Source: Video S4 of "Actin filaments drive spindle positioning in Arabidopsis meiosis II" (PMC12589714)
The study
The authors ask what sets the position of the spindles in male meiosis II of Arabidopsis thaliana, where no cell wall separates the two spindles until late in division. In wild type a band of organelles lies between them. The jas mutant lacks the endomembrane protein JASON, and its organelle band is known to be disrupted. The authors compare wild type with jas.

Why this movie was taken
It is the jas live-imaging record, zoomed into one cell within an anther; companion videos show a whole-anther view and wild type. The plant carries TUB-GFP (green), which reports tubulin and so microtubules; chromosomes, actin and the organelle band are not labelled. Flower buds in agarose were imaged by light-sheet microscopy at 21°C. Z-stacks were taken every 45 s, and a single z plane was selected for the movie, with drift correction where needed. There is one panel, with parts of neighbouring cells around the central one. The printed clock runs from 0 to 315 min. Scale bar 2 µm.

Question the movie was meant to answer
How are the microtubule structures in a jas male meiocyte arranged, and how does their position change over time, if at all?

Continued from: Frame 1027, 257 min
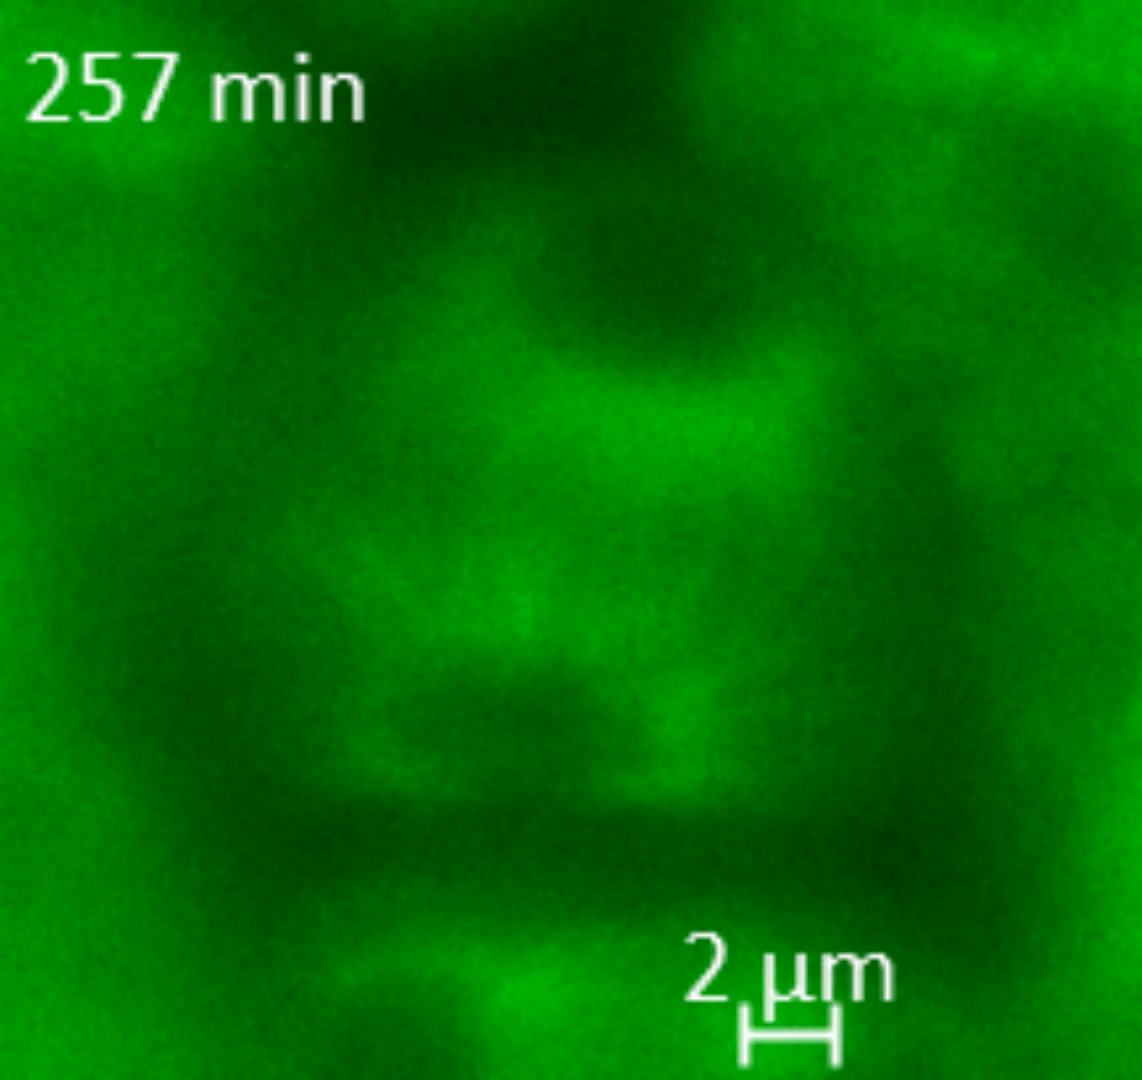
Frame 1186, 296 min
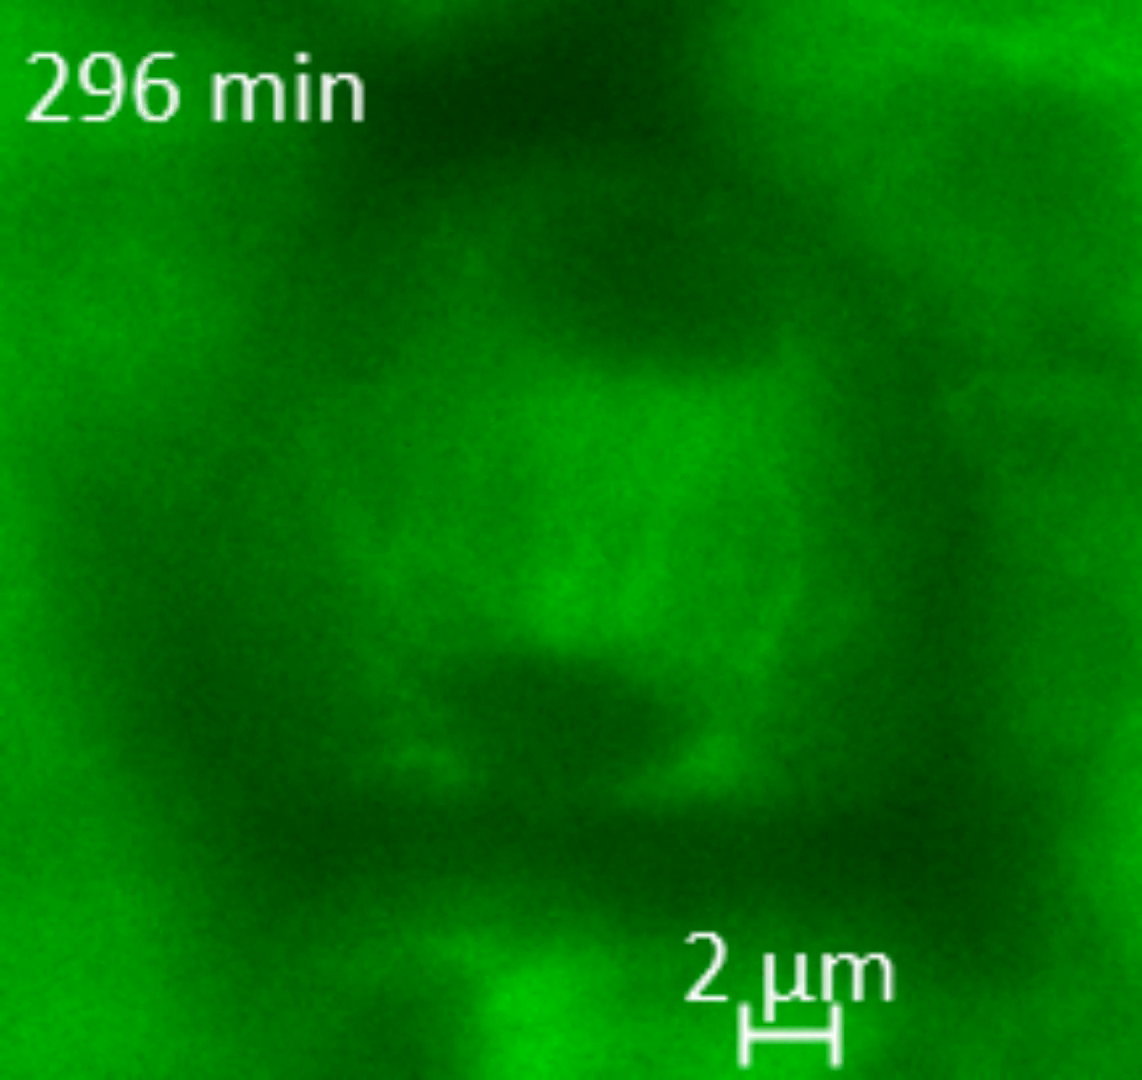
The meiocyte is joining the microtubule arrays of its two nuclei into one continuous network, while the nuclei stay apart and cytokinesis has not visibly begun. Until about 277 min TUB-GFP formed two caps on the facing nuclear sides with a weaker zone between. That zone faded from about 283 min, and by 296 min faint fibres ran lengthwise from one nucleus toward the other. Growth and overlap of the two radial arrays probably fill it, although a small focus change could blur the caps together.

Thin bundles fanned from the lower nucleus toward the cell edge around 263-270 min, and a thicker one ran along that flank at 290 min before weakening, so individual bundles are still turning over.

The lower nucleus drifted sideways gradually over the interval, by no more than about 1 µm, and remains roughly 10 µm from its sister. An overlapping array could help hold this spacing and later guide a single dividing wall, as radial arrays do in other meiocytes. Still only two nuclei appear in this plane, consistent with a dyad.

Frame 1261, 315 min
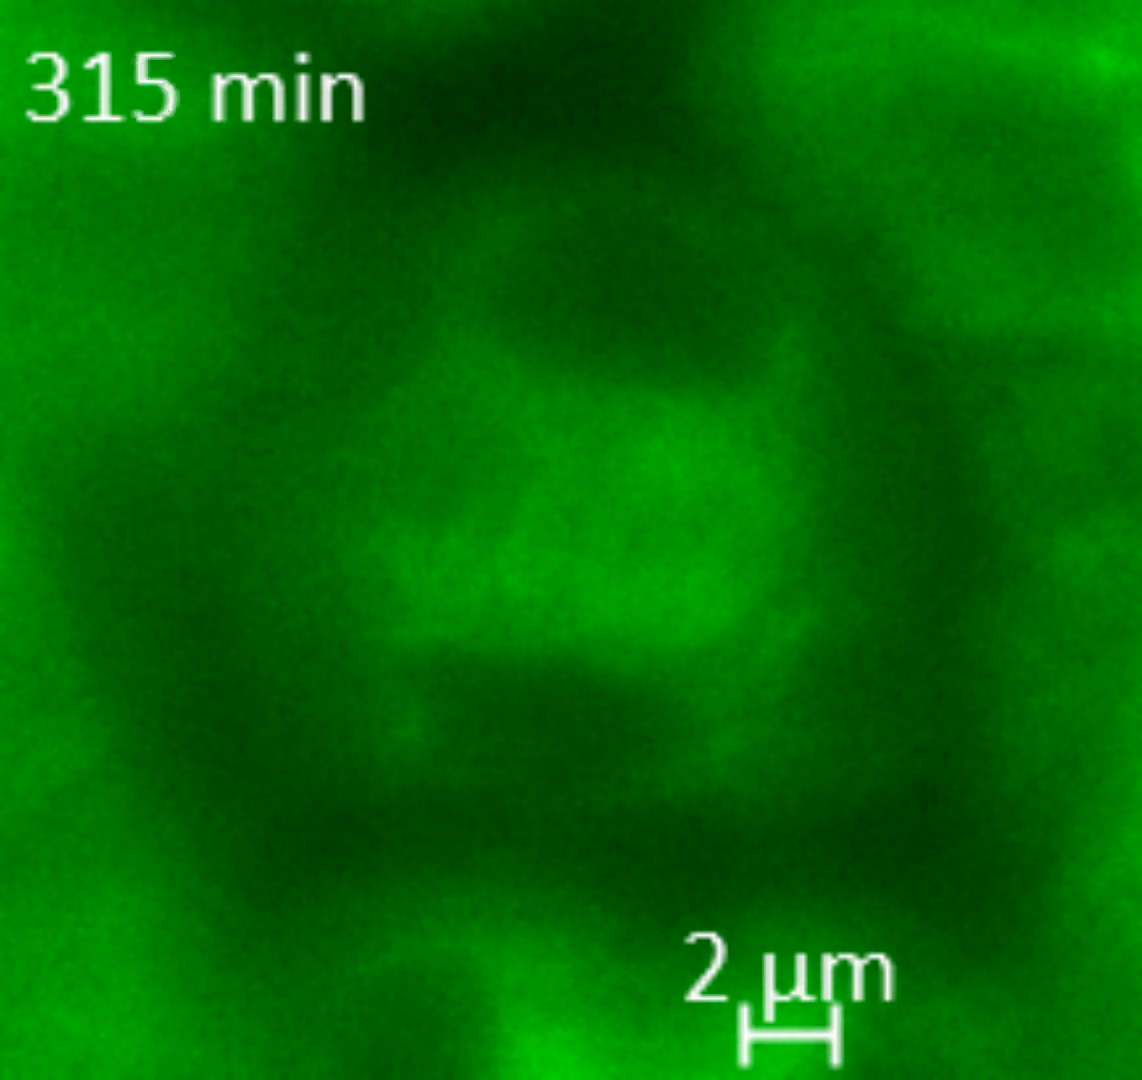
The meiocyte ends the movie with two separate nuclei spanned by a shared microtubule network that is still turning over, and with no visible cytokinesis. The joining of the two arrays has largely held: the zone midway between the nuclei stays within a few percent of the tubulin level beside them, apart from a weak dip along one flank around 302 min. By 305-309 min lengthwise bundles fill even that flank. Radial arrays probably keep growing, shrinking and overlapping without separating again, although small focus shifts could add to the flicker.

The bundles beside the lower nucleus, strong until about 299 min, have weakened by 315 min, leaving most tubulin between the nuclei. These remain about 10 µm apart, and no dividing wall or furrow crosses the network.

In this jas cell, two meiosis II spindles thus formed apart, approached and joined, and two nuclei followed, stable for nearly 150 minutes. This supports a need for JASON, probably through the organelle band, to keep spindles apart. A dyad of unreduced cells is likely but unproven, since chromosomes and other planes are unseen.

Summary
A plant meiocyte builds spindles without centrosomes, by nucleating microtubules around nuclei and chromosomes and sorting them into poles. It divides twice before walling off the products, so both meiosis II spindles share one cytoplasm. In this jas cell, TUB-GFP gathered around the prophase I nucleus (0-49 min), entered it at envelope breakdown (about 50 min) and formed one bipolar spindle by 55 min. Probable anaphase I followed at 76-80 min, then an interzonal array and two nuclei about 10 µm apart (92-128 min), linked by microtubules.

That linking network was lost at 129-133 min, both nuclei opened by about 134 min, and two spindles stood separately at 140 min. They approached, touched by 142 min and formed one array by 146 min. That array passed through a disordered, possibly multipolar state (151 min), became bipolar (156-159 min) and probably underwent anaphase II (159-164 min), its ends parting from about 4 to 7 µm in three minutes. Two nuclei had reappeared by 167 min and remained apart to 315 min, joined by a changing microtubule network, with no visible cytokinesis.

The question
In this cell, the meiosis II microtubules began as two spindles lying side by side with converging axes, and their position was not held. Their centres moved from about 8 µm apart (135 min) to 6-6.5 µm (140 min), each shifting inward by nearly 1 µm, and the spindles merged by 146 min. One shared array then produced two nuclei (159-167 min), which stayed about 10 µm apart. In the companion wild-type cell the two meiosis II spindles instead stay about 10-11 µm apart, from 143 min until 167 min, close to the end of division.

The movie answers the question clearly for microtubules in this plane, and partly for the consequence. Overlap in depth, unlabelled chromosomes and unseen planes leave mixing of the chromosome sets and a dyad unproven; the wild-type cell, too, shows only two clear nuclei in one plane for over an hour. One jas cell cannot show frequency, although in the companion view of the jas anther the next meiocyte also joins its two spindles (about 149 min). The organelle band's role is inferred from other work, in which its loss in jas lets the spindles move (PMC5853252).

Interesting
1. The two nuclei kept their distance through interkinesis (97-128 min), and the first approach, from about 10 to 8 µm, came as the microtubules linking them were lost (129-133 min), just before the nuclei opened. Those microtubules may hold nuclei apart even without an intact band, leaving spindles vulnerable once they disassemble. Timing: moderately sure, as a change of plane could add to the shift; cause: speculative. Brief microtubule depolymerisation during interkinesis, in both genotypes, would test it.

2. Both divisions began with one dense tubulin mass opposite a smaller focus (52 and about 135 min), and in meiosis II the first contact arch met that dense end (142 min). Excess nucleation there might help capture the neighbouring spindle. Low confidence, given saturation and one plane. Unsaturated 3D imaging with γ-tubulin, augmin and chromosome markers would test it.

3. The joined array became bipolar after passing through several dense foci (151-159 min), so pole focusing may absorb surplus poles. Moderate confidence, because tilt could mimic this. Imaging chromosomes and a pole marker in jas, with and without kinesin-14 mutations, would test it.

